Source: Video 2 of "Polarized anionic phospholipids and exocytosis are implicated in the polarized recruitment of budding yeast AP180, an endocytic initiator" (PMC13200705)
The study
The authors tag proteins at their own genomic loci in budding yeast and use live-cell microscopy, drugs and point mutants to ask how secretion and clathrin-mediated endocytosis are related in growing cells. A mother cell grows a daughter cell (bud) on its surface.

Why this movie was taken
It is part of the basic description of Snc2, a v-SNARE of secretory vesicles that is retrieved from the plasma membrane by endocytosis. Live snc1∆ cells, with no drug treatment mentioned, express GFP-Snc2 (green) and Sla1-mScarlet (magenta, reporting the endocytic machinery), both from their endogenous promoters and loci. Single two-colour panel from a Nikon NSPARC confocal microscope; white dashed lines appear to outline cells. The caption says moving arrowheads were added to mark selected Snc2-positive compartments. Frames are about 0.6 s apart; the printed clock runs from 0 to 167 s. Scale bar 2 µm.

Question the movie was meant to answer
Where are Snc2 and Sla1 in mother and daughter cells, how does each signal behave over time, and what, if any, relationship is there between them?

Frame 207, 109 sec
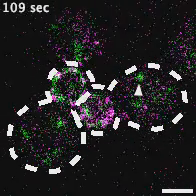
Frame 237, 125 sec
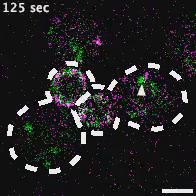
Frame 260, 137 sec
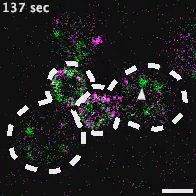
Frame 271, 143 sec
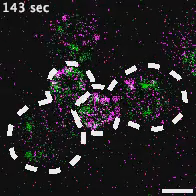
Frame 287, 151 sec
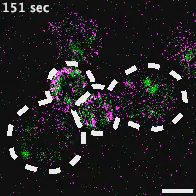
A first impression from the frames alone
An endocytic site forms next to a Snc2 compartment that was already there, then moves inward toward it. Seen in the frames: the marked Snc2 compartment is compact under the cortex from about 106 s. A Sla1 focus appears beside it only from about 121 s, is strong at 125-128 s, shifts inward as it fades and is lost by about 135 s. The compartment stretches briefly toward the site, then retreats deeper. Established: Sla1 marks coats that internalize, and other yeast work describes endocytic vesicles moving toward Tlg2 compartments. Inference: a sorting or recycling compartment may wait at the cortex and receive a vesicle on the spot, or may even bias where a coat matures. The order rules out this coat as the compartment's source. Snc2 did not clearly rise afterwards, so transfer is not shown.

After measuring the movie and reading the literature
Endocytic patch forms beside an existing Snc2 compartment
In one yeast mother cell an endocytic patch appears about half a micrometre from an internal compartment that was already there, but its small inward shift is shared by most other patches and the authors themselves marked and described this encounter.

What the tests say first. The claim that a Snc2 compartment attracts, or is specifically targeted by, this endocytic site needs proximity above chance, specific movement, and 3D contact. Proximity was at chance: 3 of 26 new Sla1 patches in the mother and unbudded cells began within 600 nm of a Snc2 compartment, against 3.6 expected, and a stricter threshold agreed. Movement was not specific: 12 of 14 other patches also shifted inward. Contact in 3D, scission and compartment identity cannot be tested in this movie.

What is seen is nevertheless correct. Sla1 marks endocytic coats; Snc2 is both a cargo and a marker of internal compartments. In the right mother a Snc2 compartment sits under the cortex from at least 103 s. A Sla1 patch appears at about 120 s, peaks at 125-131 s, and is gone by 137 s, far above the noise. No frames are duplicated or spliced. The two peaks stay 0.37-0.55 µm apart. The patch shifts inward by 86-144 nm as it fades, and the compartment then moves about 0.3 µm deeper. The green stretch towards the site starts slightly before the clear Sla1 rise. This is one event in one cell, selected by the authors.

The order means this coat did not create the compartment. Transfer is not shown: Snc2 in the compartment stayed flat after Sla1 disappeared, although one vesicle might be too dim to see. Green rose at the site in 15 of 15 Sla1 patches, so green there during Sla1 may be cargo or colour crosstalk. Crosstalk probably also explains an apparent excess of near encounters at coat peak. Coincidence is therefore almost as likely as a true encounter.

The source paper already contains this. Its caption calls the third arrowhead an interaction event in a mother cell. Its text describes Snc2 puncta as if collecting newly budded endosomes from endocytic sites, the 'vacuum cleaner' behaviour, and suggests fusion. Figure 1D arrows two mother encounters, while in the mother kymographs of Figure S1D several Sla1 traces have no Snc2 neighbour. Figure 3 is a recruitment model. The nearest other paper opened, eLife 2023, shows endocytic vesicles travelling to Tlg2 compartments, and compartments approaching stalled sites.

What is left as new is the measured order and distance for one event, and a small negative test of proximity. Movie S1 has no usable Sla1 signal, so repetition is untestable. The reading that a waiting compartment promotes a coat stays at about 0.03.

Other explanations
1. Coincidental proximity, including different depths in one optical plane: about 0.45. For: birth distances at chance (3 of 26 within 600 nm vs 3.6; median 1102 vs 1258 nm, p = 0.16; stricter threshold 1 of 24 vs 1.6, median 1784 vs 1598 nm), generic inward shift, event selected by the authors. Against: lobe timing and the compartment's coordinated retreat in this one event.
2. The compartment biases where or when the coat matures: about 0.03-0.05. For: lobe precedes clear Sla1 by about 3-5 s (n = 1). Against: birth-distance test null; no early coat marker, so the site may have existed first.
3. Green at the site is Snc2 cargo or colour crosstalk. For: site green is raised in 15 of 15 Sla1 patches, so this likely explains part of the green during the Sla1 phase. Against: it does not explain green that rises before Sla1.
4. Noise, splice or overlay artefact for the Sla1 patch: excluded.
A looser test gave an excess at coat peak (27% vs 11% within 600 nm, p = 0.003); rival 3 probably explains it, because many hits were at 0-144 nm on bright Sla1.

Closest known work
PMC13200705 (source; opened): the nearest. Same event and same reading; only measured order, distances and the negative controls are added here.
PMC10361720 (eLife 2023; passages opened): Abp1-marked vesicles travel to, or stay 3-6 s around, Tlg2 sub-compartments and disappear; Tlg2 compartments approach stalled sites in arp3-D11A; 4D. Same kind; markers differ. It states that Toshima 2006 saw Sla1- or Abp1-GFP vesicles move to the alpha-factor compartment.
PMC4775215 (eLife 2016; passages opened): vesicles move towards early endosomes along actin cables; Pan1 regulates association. No Snc2 in the passages read.
PMC8628263: abstract in search only. Toshima 2006 and Cortesio 2015: not opened, known through the papers above.

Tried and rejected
First patch detection used mis-centred masks including daughter cortex; discarded. Peak-time proximity excess rejected as probable crosstalk; the birth-time test with stricter masks found none. Movement 'towards the compartment' as a special feature: rejected after controls showed 12 of 14 other patches shift inward too. Movie S1 as a replicate: rejected, no usable Sla1. My earlier statement that the kymographs hold two examples of each order was an overstatement and is withdrawn: Figure 1D arrows mark 2 mother encounters. The proximity test was not calibrated with simulated attraction; it did recover this event itself as a near case (465 nm). Limits: compressed, display-scaled, single-plane video.

